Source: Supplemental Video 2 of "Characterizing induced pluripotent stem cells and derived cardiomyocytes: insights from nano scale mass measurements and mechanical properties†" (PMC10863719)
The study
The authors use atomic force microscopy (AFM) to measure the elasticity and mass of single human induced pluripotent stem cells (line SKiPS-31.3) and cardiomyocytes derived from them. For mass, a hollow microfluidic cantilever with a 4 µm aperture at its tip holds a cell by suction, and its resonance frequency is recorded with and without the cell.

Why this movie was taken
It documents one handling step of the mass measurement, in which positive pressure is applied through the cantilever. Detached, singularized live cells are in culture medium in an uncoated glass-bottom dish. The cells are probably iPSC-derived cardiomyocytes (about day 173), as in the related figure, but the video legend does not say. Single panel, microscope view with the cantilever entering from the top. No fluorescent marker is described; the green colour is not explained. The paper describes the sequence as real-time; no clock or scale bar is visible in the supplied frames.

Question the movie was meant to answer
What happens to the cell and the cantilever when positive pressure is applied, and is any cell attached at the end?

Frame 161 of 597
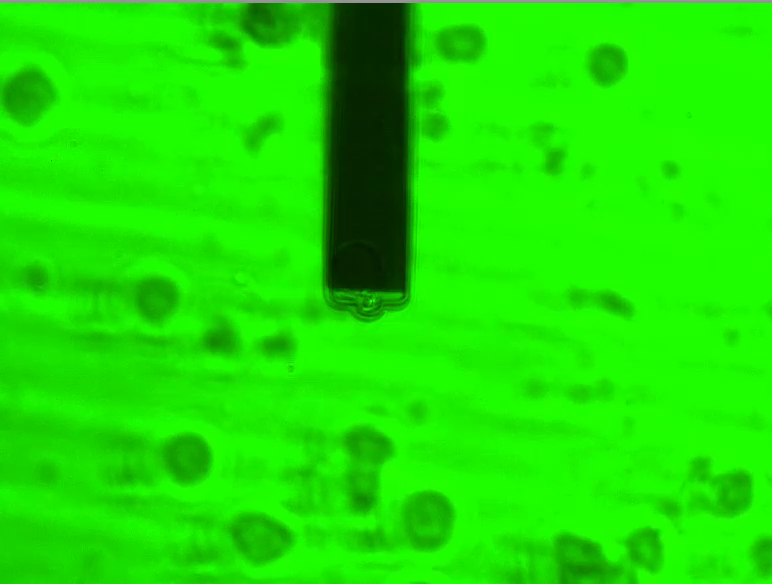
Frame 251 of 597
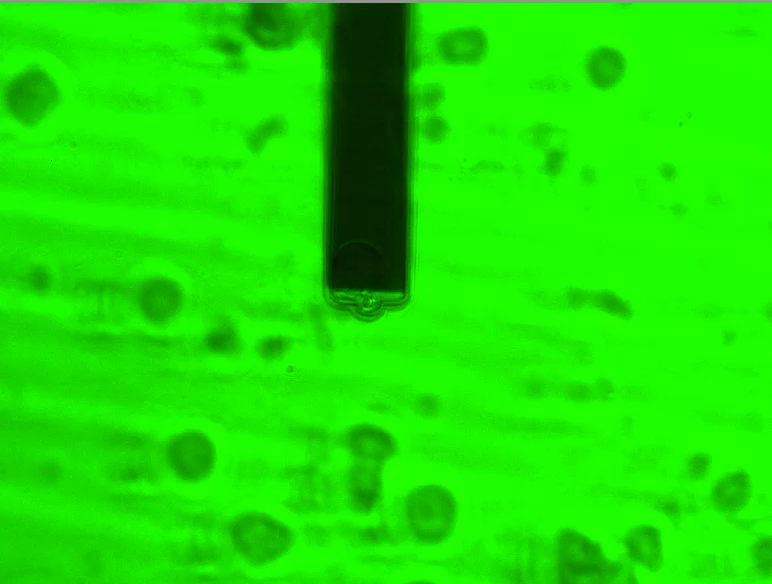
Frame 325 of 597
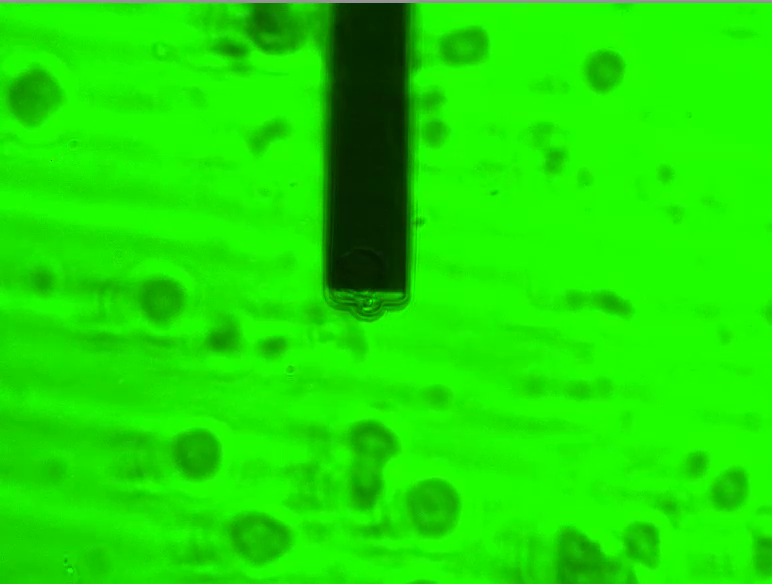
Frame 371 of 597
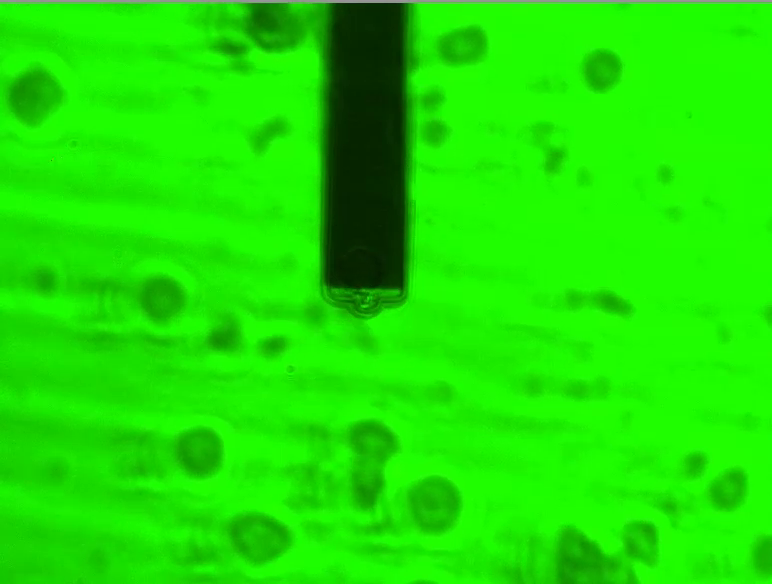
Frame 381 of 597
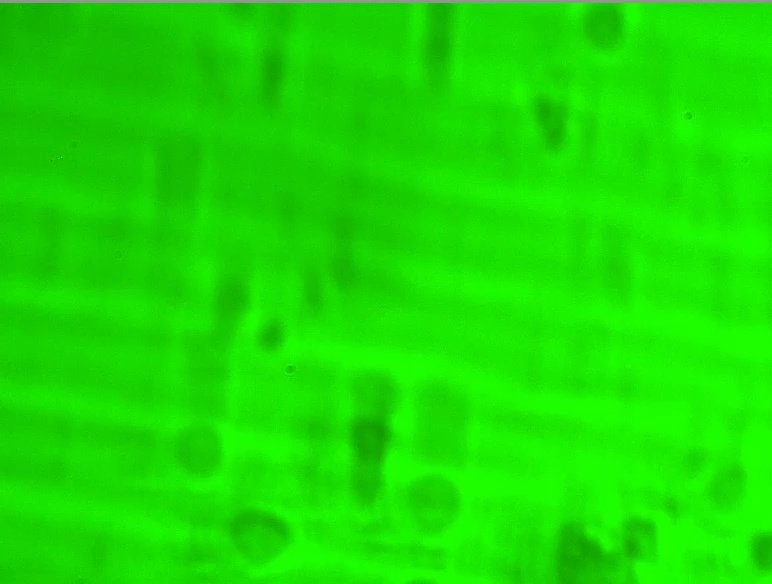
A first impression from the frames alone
The cell comes off the aperture but not off the device, and parks on the shaft for the rest of the first sequence. Frames show: the cell is unseated at 77, and from about 107 to 371 a faint cell-sized round outline stays on the shaft. It shifts with the shaft between 363 and 371. No freed cell is seen beyond the tip. Inference: a second hold replaces suction, probably weak nonspecific adhesion of the cell surface to the cantilever, or trapping by flow. Outflow at the aperture acts only on membrane over the opening, so it need not break such a contact. A cell parked here would still add mass, and its distance from the free end would change the frequency shift. An 'empty' reference taken at this stage would then be wrong.

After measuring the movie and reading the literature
Released cell stays under the probe's shaft
In the one release filmed, the cell pushed off the suction hole did not leave the probe but stayed under the shaft just behind the tip, creeping slowly toward the tip, and was no longer there when the probe was brought back into view after being lifted away.

What cannot be tested comes first: this is one release of one cell, with no z-stack, pressure log or frequency trace tied to the frames. The other movie contains no release. Adhesion is therefore an inference.

The cell sits on the aperture until frame 74, is pushed past the tip at 77-80, slides round the right corner at 84-92, and by 107 is a faint disc under the shaft behind the tip. The last step falls between two file updates, so identity there is inferred. The disc is real: its rim contrast is 8.5-14 grey levels from 107 to 371, against at most 2.0 in control boxes on the shaft, and about 2 after the probe returns. Only about 92 of 597 frames carry new content, but the disc is redrawn at keyframe 251 and then changes while the shaft does not.

Its depth matters. From 251 to 371 its rim is 1.9-2.6 px wide, like the captured cell in focus (1.8-2.2 px). Three of four dish cells are 6.1-7.2 px; the fourth gave an unreliable 1.5 px. So the disc stays near the plane of the probe and does not settle to the dish.

'Parked' needs correcting. The disc holds still from about 174 to 275, then creeps about 10 px toward the tip by 363 while the tip is fixed. A sliding cell is not firmly stuck. I favour weak sliding contact, at about 65%.

Flow is the main rival. Surroundings are static before release, then converge on the probe region from about 144 to 363 (70-88% of patches inward), far less after the return. The cause is unknown, and no clear outward push was measured after release. Against a simple sink at the aperture, the nearest cell moved no more than a cell 270 px away, and the fitted centres lie right of the tip.

Where the cell went is not seen: frames 380-418 are smeared and registration failed. The shaft is clear at 434-586.

Fig. 2b labels a frame near 84 'released', then shows 'No cell' after the return; the graphical abstract shows only the attached cell. The supplement says the lift and refocus ensure complete detachment, so the authors' own check covers this case. A wrong empty reference is a caution, not a finding.

Sticking of mammalian cells to such probes despite overpressure and coating is published (PMC3527581), as is the effect of position on mass (PMC5697875). What remains is one filmed example of a known handling problem.

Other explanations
1. Held or steered by flow without contact, about 25%. For: surroundings are static to about 123 and then converge on the probe region; from 144 to 363 the inward fraction is 0.70-0.88 of about 61-71 tracked patches per interval, median radial drift -0.4 to -2.0 px per 100 frames, against -0.07 to -0.36 in 464-586. Patches overlap on the same cells and are not independent. Cause unknown: renewed aspiration, buoyant plume, focus or stage change. Against: a sink at the aperture should move the nearest cell fastest, yet it moves about 10 px while a dish cell about 270 px away moves about 13 px; fitted convergence centres lie 90-160 px right of the tip. A clear outward push just after release was not found (median 0.01-0.13 px per 100 frames, 77-123).
2. Cell loose in the gap or on the dish below the shaft, about 10%. Lying at the depth of the dish cells is disfavoured by rim width 1.9-2.6 px against 6.1-7.2 px in 3 of 4 dish cells; hovering very close beneath the shaft is not excluded. No matching disc stands out once the probe is gone, but those frames are smeared and registration failed.
3. Optical ghost or compression artefact, under 2%: contradicted by control boxes and keyframe. Some smearing is real, as with the old arc lingering at 77-82.

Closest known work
Nearest: PMC3527581 (opened). Same kind of hollow suction cantilever, cells expelled with a 1000 mbar pulse; even with a PLL-g-PEG antifouling coating 'the sticking of the mammalian cells could not be entirely prevented'. Left as new: one filmed case in an iPSC mass-weighing set-up, with the cell creeping under the shaft before it was gone; in the passages read they show no such image, and they used HeLa/HEK for adhesion force.
PMC5697875 (opened): cell position along a cantilever is crucial to frequency-based mass; dried yeast. Covers the position argument.
PMC12996985 (opened): bleach cleaning of the probe between measurements. PMC7337302 (opened): no retained released cell in the passages read. PMC9095720 and PMC6952389 (opened): no match to the words searched.

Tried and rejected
Stale-block explanation: rejected by keyframe 251 and the box-change test. Ghost on the shaft: rejected by control boxes and the empty return. Focus test added on review: 3 of 4 dish cells clearly blurrier than the disc, 1 unreliable. Locating the freed cell at 380-418 by registration: failed, so its fate is unknown. Pure sink at the tip: not established. Second movie as release control: no release in it. First tracking script crashed, rerun as a check.

